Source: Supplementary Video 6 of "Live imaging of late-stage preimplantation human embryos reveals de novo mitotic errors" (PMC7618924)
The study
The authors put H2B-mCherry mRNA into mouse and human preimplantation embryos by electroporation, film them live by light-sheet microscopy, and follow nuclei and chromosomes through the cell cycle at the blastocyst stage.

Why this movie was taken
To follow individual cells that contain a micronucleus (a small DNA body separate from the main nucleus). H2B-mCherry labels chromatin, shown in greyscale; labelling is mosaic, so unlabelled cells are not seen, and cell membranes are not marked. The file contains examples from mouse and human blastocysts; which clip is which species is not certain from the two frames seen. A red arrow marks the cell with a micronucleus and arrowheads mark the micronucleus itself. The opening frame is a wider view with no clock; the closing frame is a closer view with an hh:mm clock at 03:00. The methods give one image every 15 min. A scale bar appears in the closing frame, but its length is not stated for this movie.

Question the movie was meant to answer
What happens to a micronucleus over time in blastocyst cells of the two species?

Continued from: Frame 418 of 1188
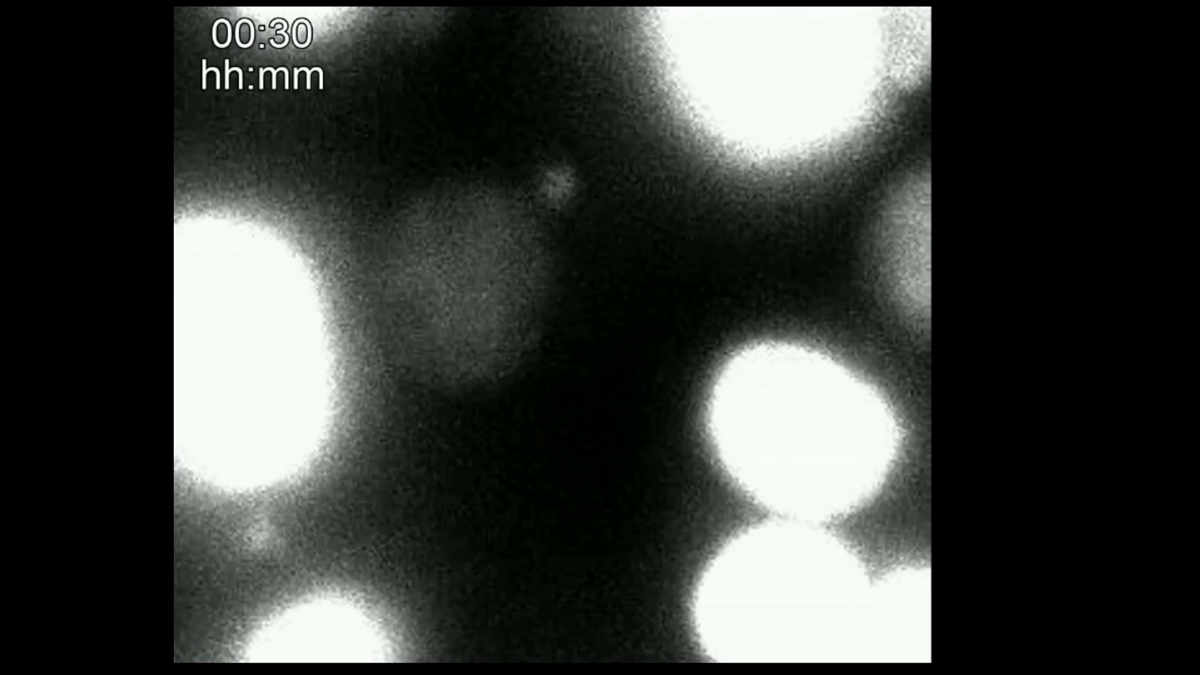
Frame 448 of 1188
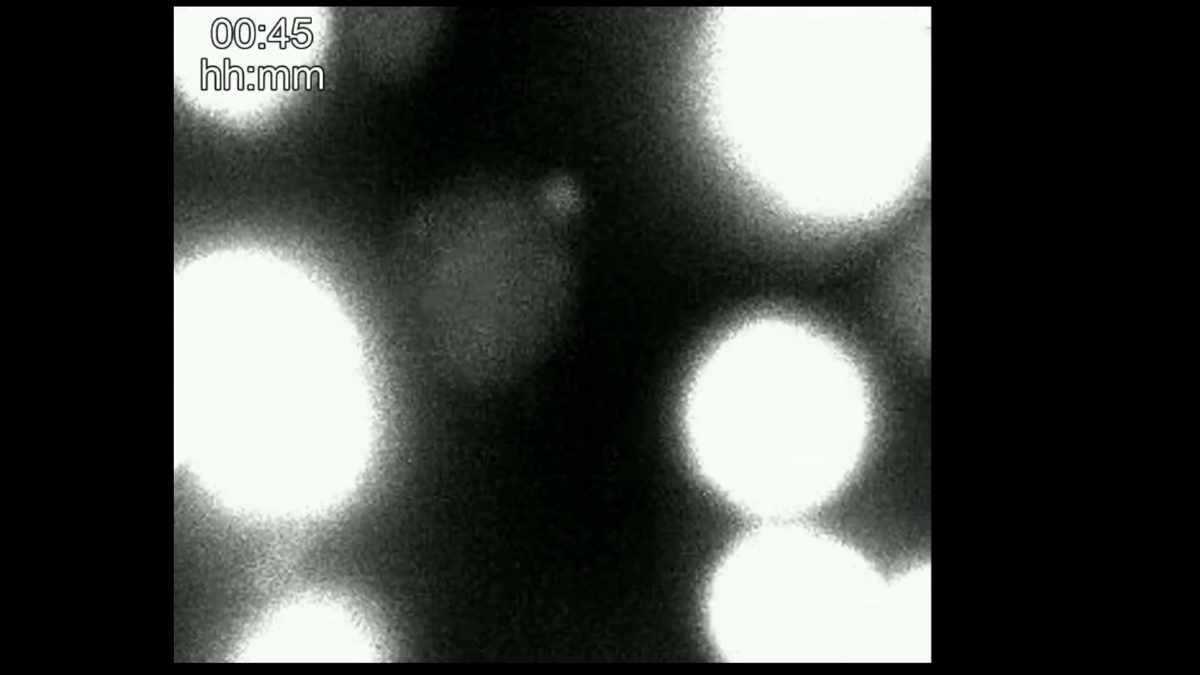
The human micronucleus comes to lie against the main nucleus, but remains a distinct body, so fusion is not shown. Clear of the nuclear edge in the carried-over 00:15 image, it overlaps or touches that edge at 00:30 and stays there at 00:45, when both have shifted slightly the same way. Keeping its place on the nucleus as they shift further supports one cell holding both. It dims at 00:30 and recovers by 00:45, so depth is likelier than DNA loss. Contact could come from cytoplasmic crowding or nuclear rotation, but overlap in depth would look the same. The main nucleus is still smooth, without visible condensation, so the cell is probably in interphase.

The surrounding nuclei keep shifting, and one that bulged becomes round; rotation or an overlapping neighbour moving away could explain this, since saturation hides its chromatin. The second speck gives way to haze, probably leaving focus.

My carry-over reading is confirmed: the cells change position while the clock still reads 00:30.

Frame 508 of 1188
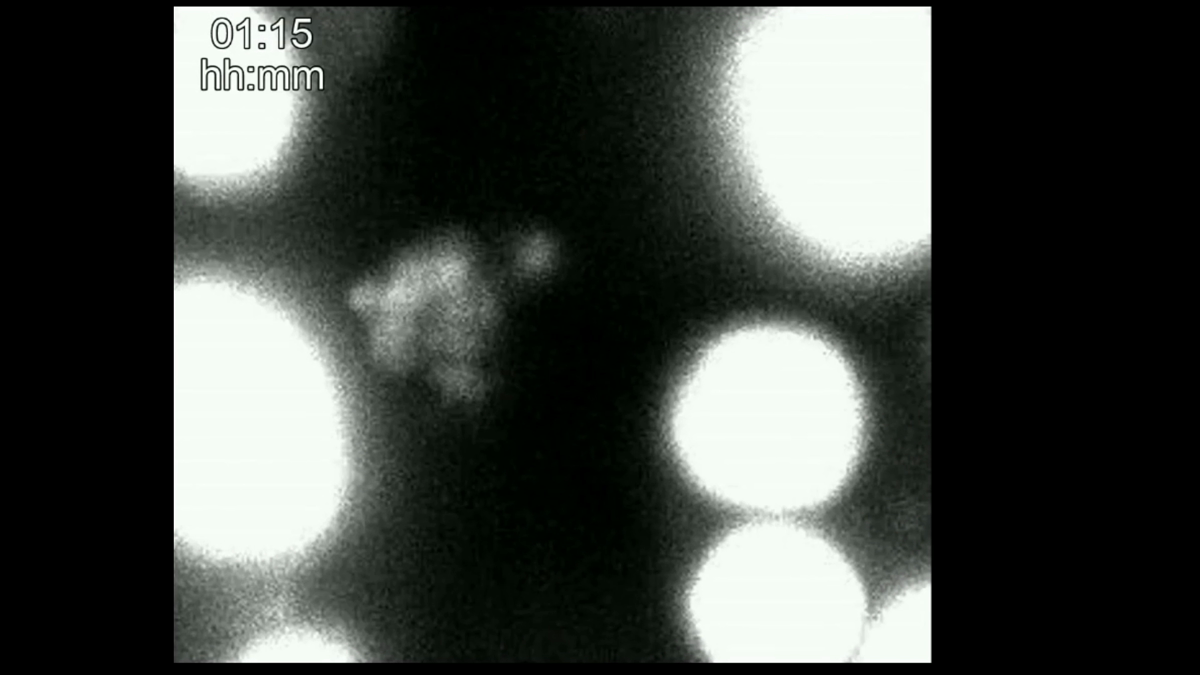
The human marked cell enters mitosis with its micronucleus still outside the main chromosomes. At 01:00 its nucleus is smooth and the micronucleus sits on its edge. By 01:15 the nucleus has become a smaller, brighter, ragged clump, probably prometaphase, with the envelope broken down and the spindle beginning to gather chromosomes. Compaction concentrates the same H2B-mCherry, which explains most of the brightening, roughly twofold. A dying nucleus is possible, but usually breaks into rounder, smoother bodies. The change fits within about one 15-minute interval, so the cell was probably in G2 when the clip began.

As the main chromatin draws in, a clear gap opens beside the micronucleus, so their earlier contact was touching or overlap, not fusion, unless this is a newly displaced chromosome. The micronucleus does not match the main chromatin: once the overlapping nucleus is allowed for, it brightens by only about a tenth, within its earlier swings, and does not shrink. Its DNA may already have been compact, or may be condensing late, though a body this small is too blurred to show modest compaction. Whether its DNA attaches to the spindle remains open. A small lobe on the clump's far side could be a chromosome not yet gathered in. Neighbouring nuclei stay smooth-edged, so divisions here are not synchronous.

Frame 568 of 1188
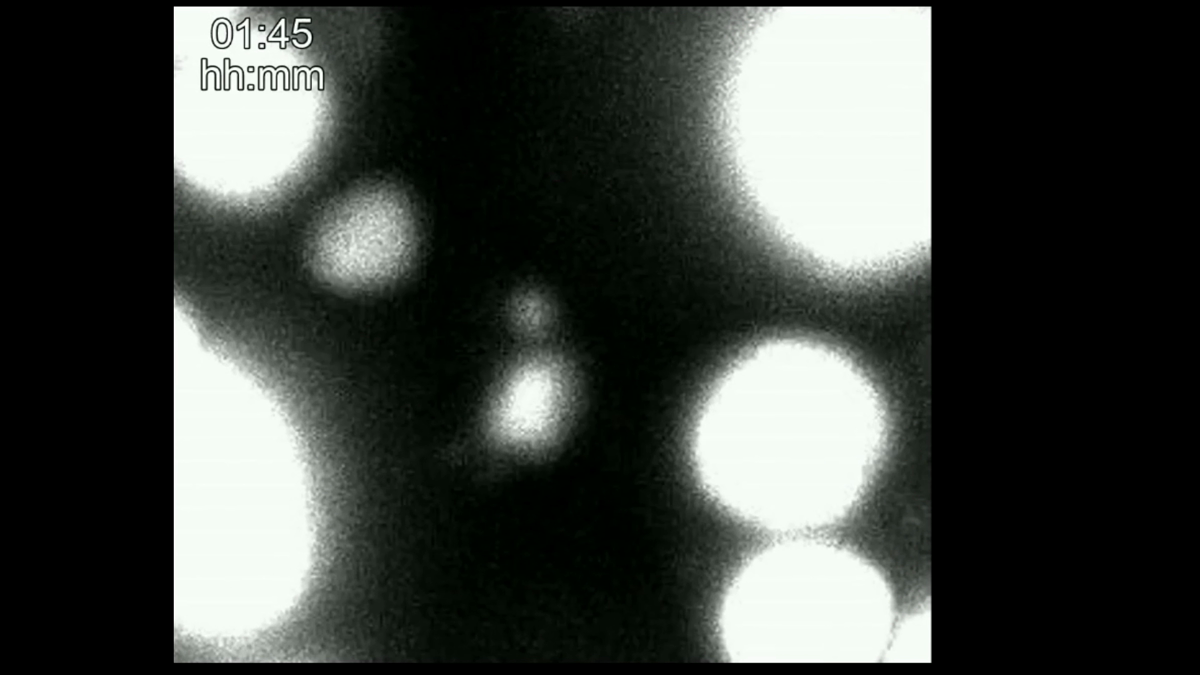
The human marked cell completes chromosome segregation while its micronucleus stays apart from the spindle-aligned chromosomes. By 01:30 the ragged clump has become one dense, smoother band, probably a metaphase plate, and the lobe left outside it at 01:15 is gone, probably gathered in. By 01:45 two rounded chromatin sets lie apart along an axis roughly perpendicular to that band, as in late anaphase to telophase. This supports prometaphase at 01:15 and makes a dying nucleus very unlikely.

The micronucleus never joins the plate and remains one round body on the side where one set later arrives. It moves much less than that set and ends almost touching it, so it was probably carried in the cytoplasm rather than pulled by the spindle, perhaps lacking a working kinetochore. That daughter is its likely inheritor, although no membrane shows this and the first clip's micronucleus changed neighbours later. The nearer set looks smaller and brighter, more likely from tilt or depth than unequal chromosome number.

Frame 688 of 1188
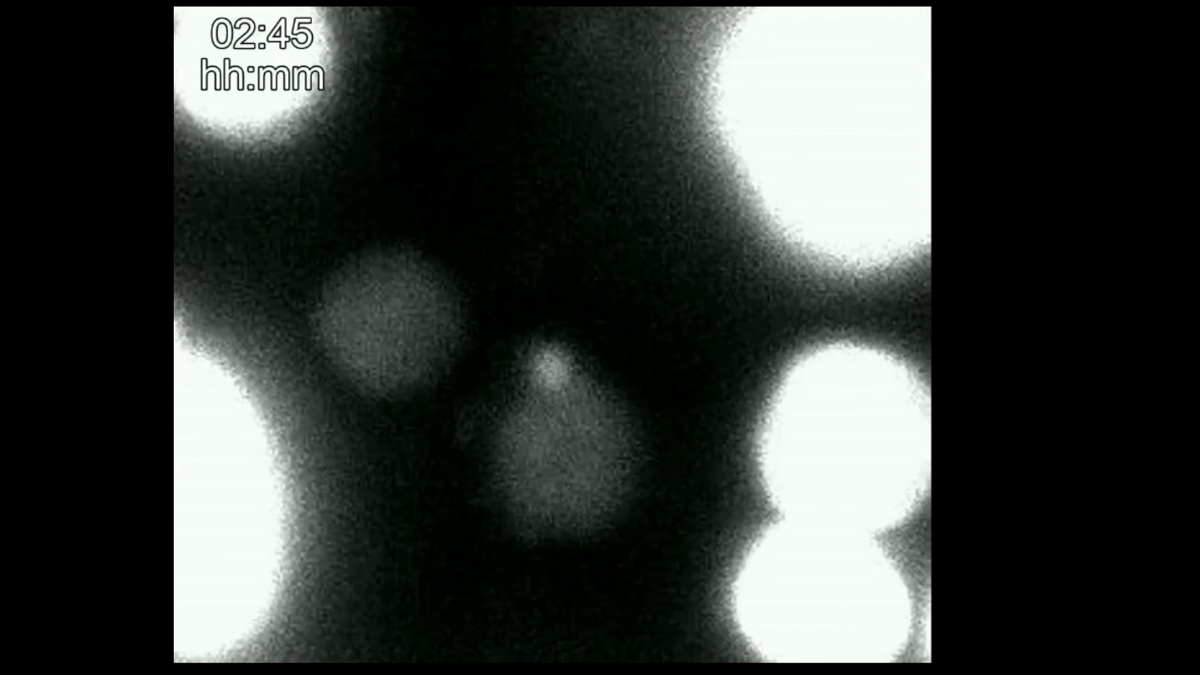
The human daughters return to interphase while the micronucleus stays a separate compact body. Most of the change falls between 01:45 and 02:00, when both chromatin sets swell into dimmer, rounded nuclei, as expected when chromatin decondenses and re-formed envelopes resume import; they grow only slowly afterward. The two reach similar size and brightness, which supports my view that their earlier difference was tilt or depth, or slightly uneven decondensation.

The micronucleus does not follow this course. Dimmer than both sets at 01:45, it is brighter than either nucleus by 02:15, before it clearly overlaps the nearer one, so overlap alone cannot explain it. Its chromatin probably stays more condensed, perhaps because its envelope imports poorly. It then rests on that nucleus's edge, largely because the nucleus has grown toward it: their centres stay about equally far apart as both drift together. An hour of shared movement strengthens inheritance by this daughter, but shows neither fusion nor a cell boundary.

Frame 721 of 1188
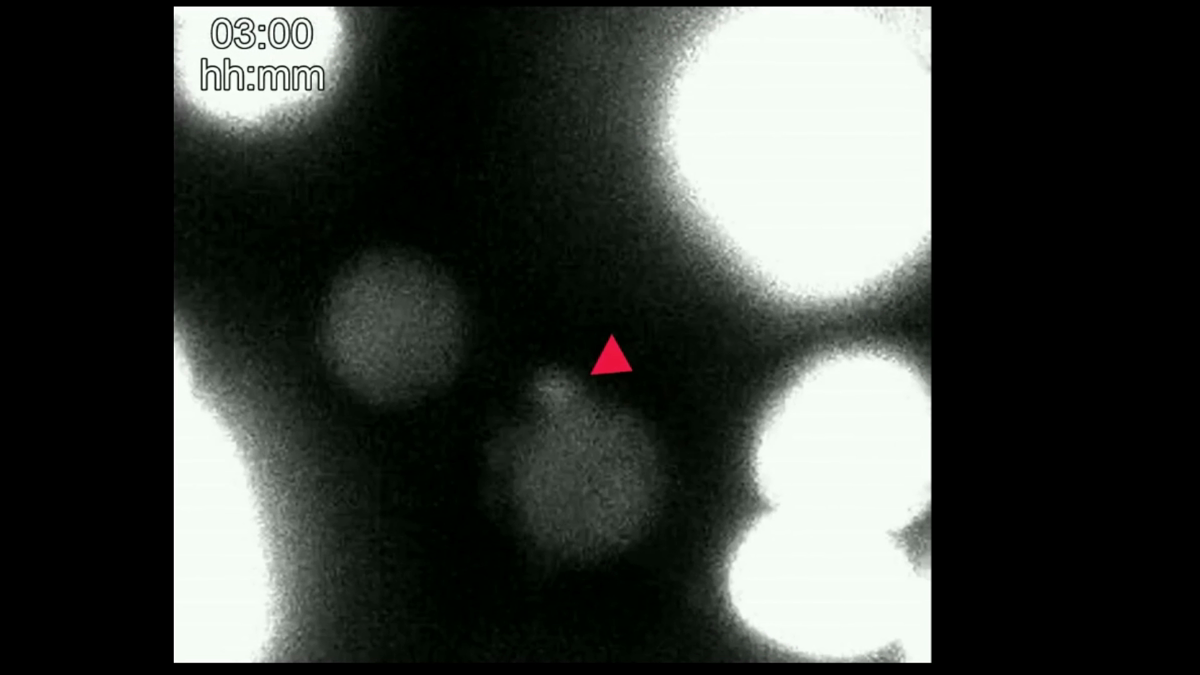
The human daughters stay in interphase, and the micronucleus remains a separate body on the edge of the nearer nucleus about an hour after both nuclei re-formed. It shifts with that nucleus, more than the sister does, and their spacing holds, so inheritance by this daughter gains some support, though still without a visible cell boundary. The sister nucleus hardly changes in size or brightness, so most post-mitotic swelling is probably over.

The micronucleus dims to nearly the brightness of the nucleus beside it. This weakens my suggestion that its chromatin stays more condensed: it may be decondensing late. Equally, it may have changed depth, or lost signal from overlap as the nucleus, tapered toward it at 02:45, became rounder and left it projecting like a bud. That separation argues against fusion, but one dim image cannot show DNA loss or envelope rupture. The large bright neighbour closes in on the pair, probably through continued tissue movement.

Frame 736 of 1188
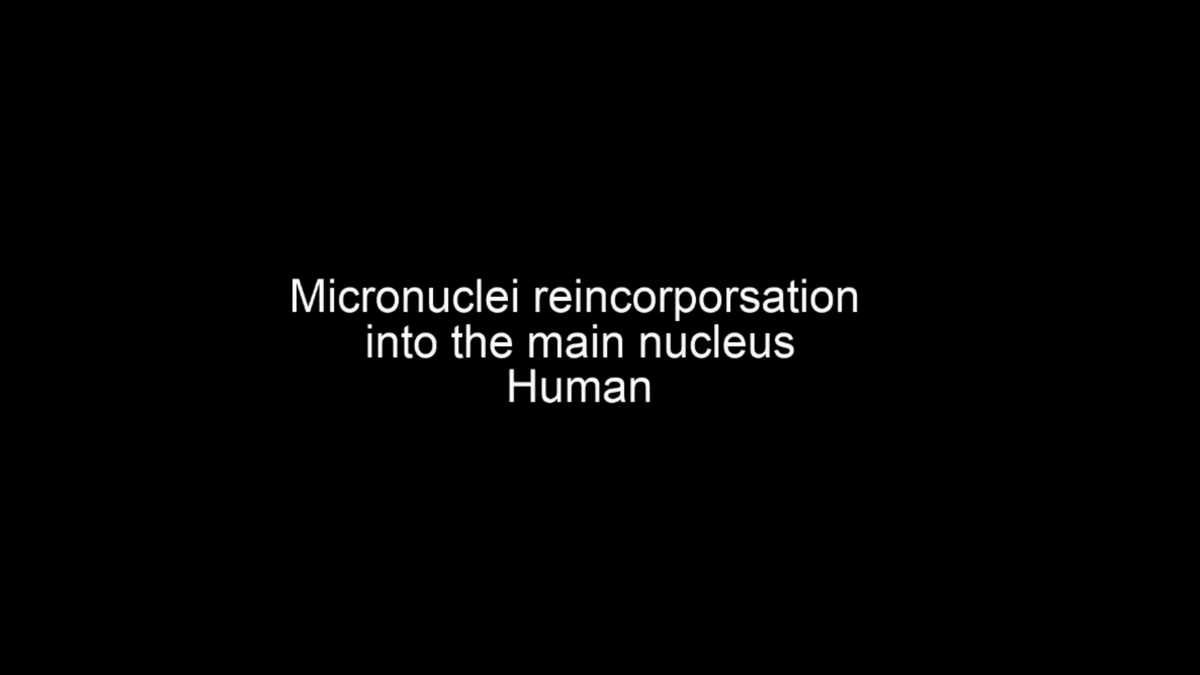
The human daughters and their micronucleus show no further change before this clip ends at 03:00. The final image is simply held on screen, so it adds no evidence of stability. The last visible outcome is a micronucleus that went through a whole mitosis outside the main chromosomes and still projects from the edge of one daughter nucleus, which fits passive inheritance but leaves its later fate unknown.

The next title names reincorporation into the main nucleus in human, the authors' reading of cells not yet shown. In other cells this usually happens through mitosis: both envelopes break down, the micronuclear chromosome attaches to the spindle, and one new envelope encloses it with the rest. That probably requires a working kinetochore, which I suspected the earlier micronuclei lacked. Convincing evidence would be the body joining the condensed chromosomes and no separate body reappearing beside either daughter, since overlap in depth alone can mimic fusion.

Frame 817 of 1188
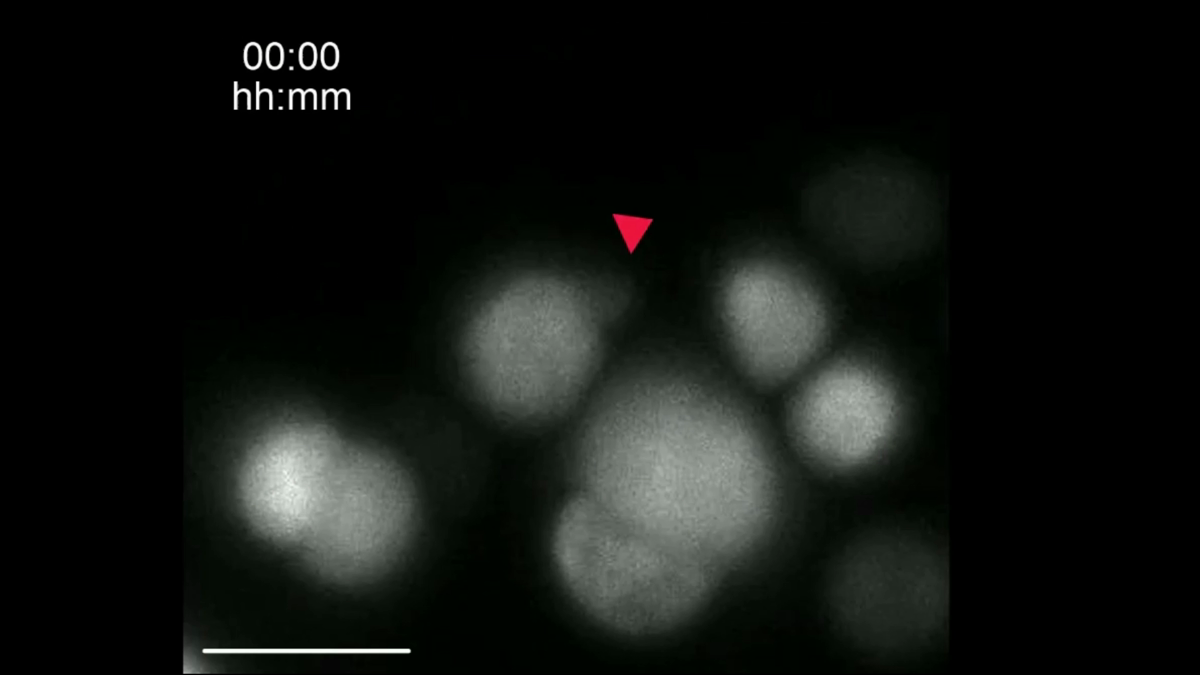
A third marked cell, the second human one, starts in interphase with its micronucleus already against the main nucleus. At 00:00 that nucleus is round and smooth-edged with no sign of chromosome condensation, and the micronucleus projects from its edge as a fainter bud, so reincorporation has not yet been shown. Contact at the start matters: the bud could later vanish simply by moving in front of or behind the nucleus, without fusing.

This micronucleus is roughly a third of the nuclear diameter, larger than the earlier two. A few percent of nuclear volume could hold a whole chromosome, which would more likely carry a centromere able to bind the spindle. Its dimness may reflect depth, low histone import or looser chromatin.

The wide view almost certainly shows the same human embryo as the previous clip, since many nuclei recur in the same arrangement, including that cell's dim nucleus with its own separate micronucleus. The two human cells are then neighbours in one embryo. Here the second cell's micronucleus is a small ring-like body with a darker centre, arguing against a compact apoptotic fragment. The neighbouring nuclei do not match 00:00, so this is another time point, not the starting state.

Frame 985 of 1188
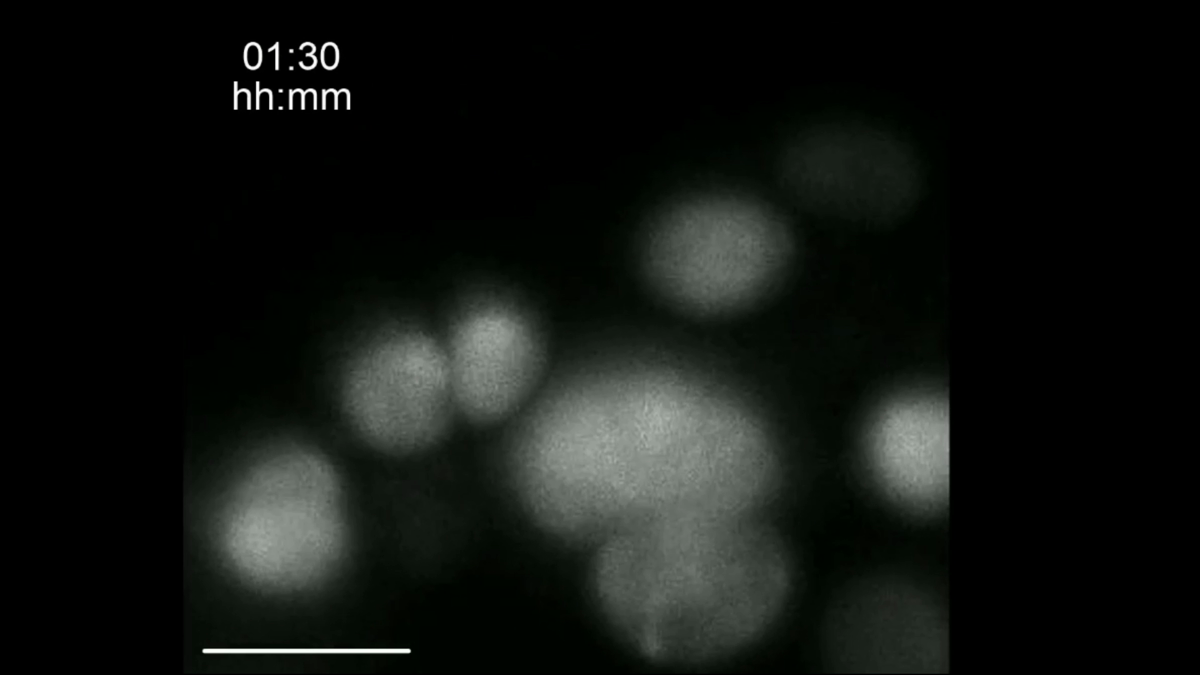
The marked human cell goes through mitosis, and its micronucleus probably joins the main chromosomes as it does so. At 00:30 the main nucleus turns mottled and the micronucleus beside it becomes a lobed body with small chromatin clumps. This matched condensation suggests that both sit in one cytoplasm and respond to the same mitotic kinases. By 00:45 coarse, bright chromosome clumps fill the nuclear area and no separate body remains, so the merging fits late prophase to prometaphase, when envelopes break down and spindle microtubules can reach both sets. The mass is tighter at 01:00. Two smooth sister nuclei lie side by side by 01:15, then swell and dim slightly; anaphase fell between images.

Neither daughter has a visible micronucleus by 01:30, unlike the earlier clips, which supports reincorporation. Mixing near the main nucleus and a working kinetochore could explain it, but neither is visible. The body could still be hidden in depth, and which daughter received its DNA is unknown.

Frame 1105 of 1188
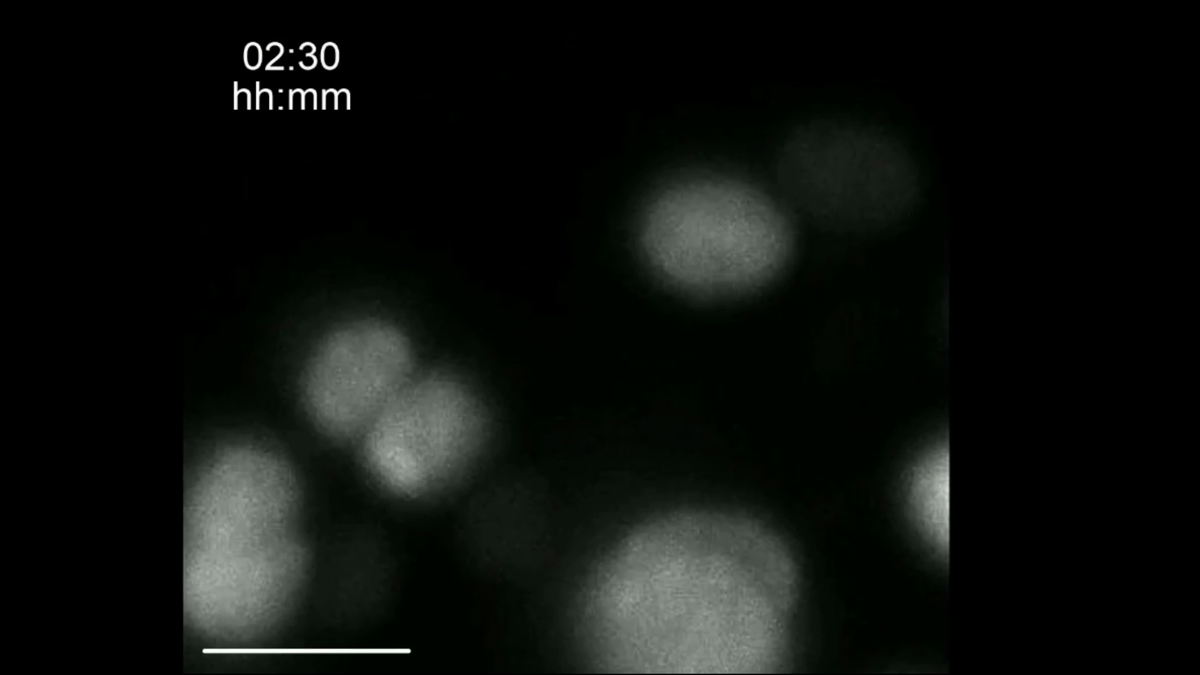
The human daughters stay in interphase from 01:30 to 02:30, and no separate micronucleus emerges beside either one, which strengthens reincorporation. Both nuclei keep smooth edges, and the one that began narrower rounds up and widens most by 01:45, as expected from continued decondensation and import, or from a changed tilt. They remain touching while the pair turns, mostly between 02:00 and 02:30, probably pushed by moving neighbours. The turning gives the pair several viewing angles, making a body hidden behind a nucleus less likely.

Both daughters carry a brighter patch near their contact at 01:45 and 02:00, so overlap or similarly arranged chromatin explains these better than rejoined DNA in one of them. By 02:30 one patch lies at the edge of the daughter that rounded up, away from the sister. It could be dense chromatin, perhaps even the rejoined DNA, or a micronucleus lying over it; H2B alone cannot tell.

A very dim neighbour supplies a small body that could be mistaken for a returning micronucleus. Its single mottled nucleus at 01:45 gives way to two parts by 02:15 and two round nuclei by 02:30, so it probably divided, and the faint body near the pair is one of its daughters. The arrangement at 02:15 matches the first human cell's wide view, so that clip began about two hours after this one. That cell's micronucleus, visible in this clip's wide view too, was therefore already separate well before its own clip started.

